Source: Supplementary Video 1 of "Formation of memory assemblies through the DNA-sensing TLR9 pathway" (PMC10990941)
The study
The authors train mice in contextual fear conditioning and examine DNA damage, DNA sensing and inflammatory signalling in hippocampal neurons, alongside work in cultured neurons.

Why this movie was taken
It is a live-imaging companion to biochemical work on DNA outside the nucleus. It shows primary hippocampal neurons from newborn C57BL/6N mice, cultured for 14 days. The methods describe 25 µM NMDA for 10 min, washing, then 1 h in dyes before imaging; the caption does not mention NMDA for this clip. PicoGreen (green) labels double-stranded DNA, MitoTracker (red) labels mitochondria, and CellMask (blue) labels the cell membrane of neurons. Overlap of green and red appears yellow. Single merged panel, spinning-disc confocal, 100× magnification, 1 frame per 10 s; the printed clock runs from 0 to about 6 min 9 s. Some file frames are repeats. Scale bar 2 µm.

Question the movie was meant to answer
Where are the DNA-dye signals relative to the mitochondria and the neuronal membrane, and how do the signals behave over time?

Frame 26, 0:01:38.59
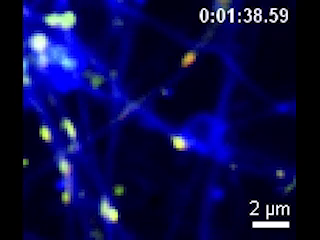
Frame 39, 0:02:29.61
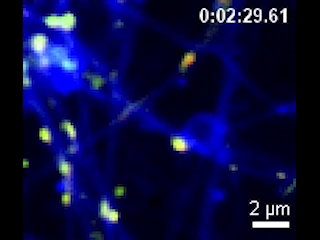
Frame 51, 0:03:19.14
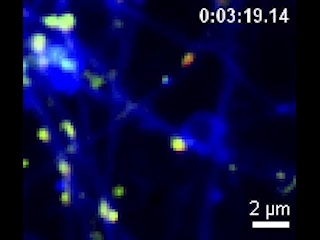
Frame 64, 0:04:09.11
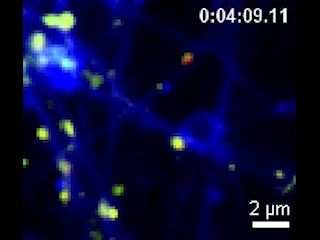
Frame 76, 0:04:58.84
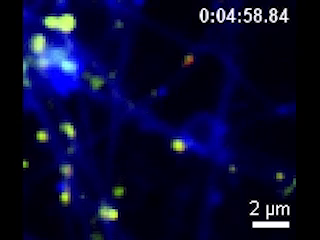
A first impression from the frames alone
The visited mitochondrion gains PicoGreen, then loses it more deeply than MitoTracker. Seen: the mitochondrion starts MitoTracker-dominated, becomes richer in PicoGreen by about 1:30-2:20 while the body stands clear, then dims. The notes measure about 20% of its 2:19 PicoGreen and 30% of its MitoTracker at 5:38. Known: MitoTracker loading, and probably PicoGreen retention, depend on membrane potential, and illumination can damage mitochondria. Inference: depolarisation, permeability change, mtDNA loss or movement out of plane could cause it; the greater PicoGreen loss is the unusual part. No emerging DNA is visible.

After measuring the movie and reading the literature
One mitochondrion's DNA dye fades ahead of neighbours
In a six-minute movie of cultured neurons, one of eleven measured bright objects loses its DNA dye faster than its mitochondrial dye, but the change partly reverses and begins as a streak apparently on the same fibre also dims, so movement out of the single focal plane is at least as likely as loss of dye, and DNA loss is not shown.

What cannot be tested comes first: one merged, compressed focal plane, with no z-stack, raw channels or membrane-potential probe, cannot identify the cause.

A small orange mitochondrion on a fine neurite is repeatedly passed by a mobile PicoGreen particle. The first reader said it gains PicoGreen, then loses it more deeply than MitoTracker.

The gain is not special. Relative to seven reference objects its green/red ratio stays within 0.95-1.05 from frame 6 to frame 41.

The late loss is in the pixels of this one mitochondrion, 1 of 11 objects measured. From 2:19 to 5:38 red falls to 29-39% and green to 20-27%, depending on the region used. Its late ratio is 0.77-0.81 of peak at every brightness threshold tried; ten controls give 0.93-1.12. Three blobs that dim to about half, and a streak that fades to about a tenth, keep their ratio within a few per cent in the main measurement. Uniform bleaching therefore does not explain it.

Several measurements count against a lasting loss. The ratio climbs from 0.58 back to 0.67-0.68 in frames free of the particle, before falling again. A small green cut-off of 7-8 counts could produce the late overall ratio, although it fits the brightest pixels and the dim streak poorly. One neighbour also slips to 0.93-0.95 at high thresholds, and the noisy streak has an equally large short drop.

The divergence starts just after the particle overlaps the mitochondrion, and the particle then looks brighter. A DNA handover predicts a drop at each visit; 2 of 4 overlaps fit, the ratio also falls without contact, and the particle's membrane dye brightens too. I put this at 5%.

My narrow favourite is geometry: the neurite moves in depth and the two dyes, unevenly placed in this mitochondrion, leave the plane at different rates. The simultaneous fading of the streak, the partial recovery, the strong colour gradient and the shrinking outline fit. Against it, green falls in both halves of the body. Loss of dye from a depolarised or light-damaged organelle is the main rival, at 35%; a related DNA dye needs membrane potential for loading.

The paper does not report or plot this. Text, Fig. 1f, Extended Data Figs 2 and 10, the review file and both other supplements were checked. The other movie is fixed nuclei. PicoGreen loss after forced mtDNA destruction and nucleoid extraction to endosomes are known elsewhere. What is left is an uncalibrated single case: a caution about reading colour as DNA content in this clip, and not evidence of DNA release.

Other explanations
A. PicoGreen fluorescence lost inside the organelle (depolarisation, local photodamage or bleaching), no DNA loss needed, about 35%. FOR: 10 controls keep or raise their ratio, and green falls through the whole body; loading of a related cyanine DNA dye depends on membrane potential. AGAINST: the partial recovery, one organelle, no potential readout; a check concerns loading, not retention.
B. Display cut, compression or cross-talk, about 10%. FOR: a green cut of 7-8 counts gives the integrated late ratio. AGAINST: bright pixels still fall (ratio 0.81 of peak at R>90), constant ratio at peak, and the very dim streak keeps its ratio.
C. DNA handed to the visitor, about 5% (see novel_case).
D. DNA degradation or other release, about 5%: no emerging green visible; not excluded.
E. Uniform bleaching: rejected as the cause of the ratio fall; the trend in most controls is the reverse.

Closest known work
Nearest for the dye-loss rival: PMC6143240 (opened at passages). Same: mitochondrial signal of a cyanine DNA dye depends on membrane potential. Differs: SYBR Gold, FCCP before loading, HeLa/A549. Left as new: only one uncalibrated organelle whose PicoGreen/MitoTracker ratio falls over minutes, cause unknown.
PMC4463621 (opened at passages): same dye pair, PicoGreen puncta vanish over 24-72 h as a restriction enzyme destroys mtDNA; differs in cause, time and cell type.
PMC9640553 (opened at passages): damaged nucleoids extracted to VPS35 endosomes; bears on the handover reading; Twinkle marker, induced damage, not neurons.
PMC11853634 (abstract only): imaging phototoxicity alters mitochondrial shape in fibroblasts; no PicoGreen measurement seen there.

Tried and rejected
Organelle-specific early gain: rejected, shared. Uniform bleaching as cause of the ratio fall: rejected. Saturation bias: m10, m9, m8 and m20 clip in green, so only pixels below 245 were used. Fixed green cut: fits the integrated late ratio, fits bright pixels and the streak poorly; kept at 10%. Centroid shift as nucleoid exit: about 1 px with a fixed channel shift in all mitochondria. Neurite membrane-dye profile as focus measure: too noisy. One-way loss: contradicted by the partial recovery. Literature searches showed no matching single-organelle report in the listed abstracts; that is not proof of absence.

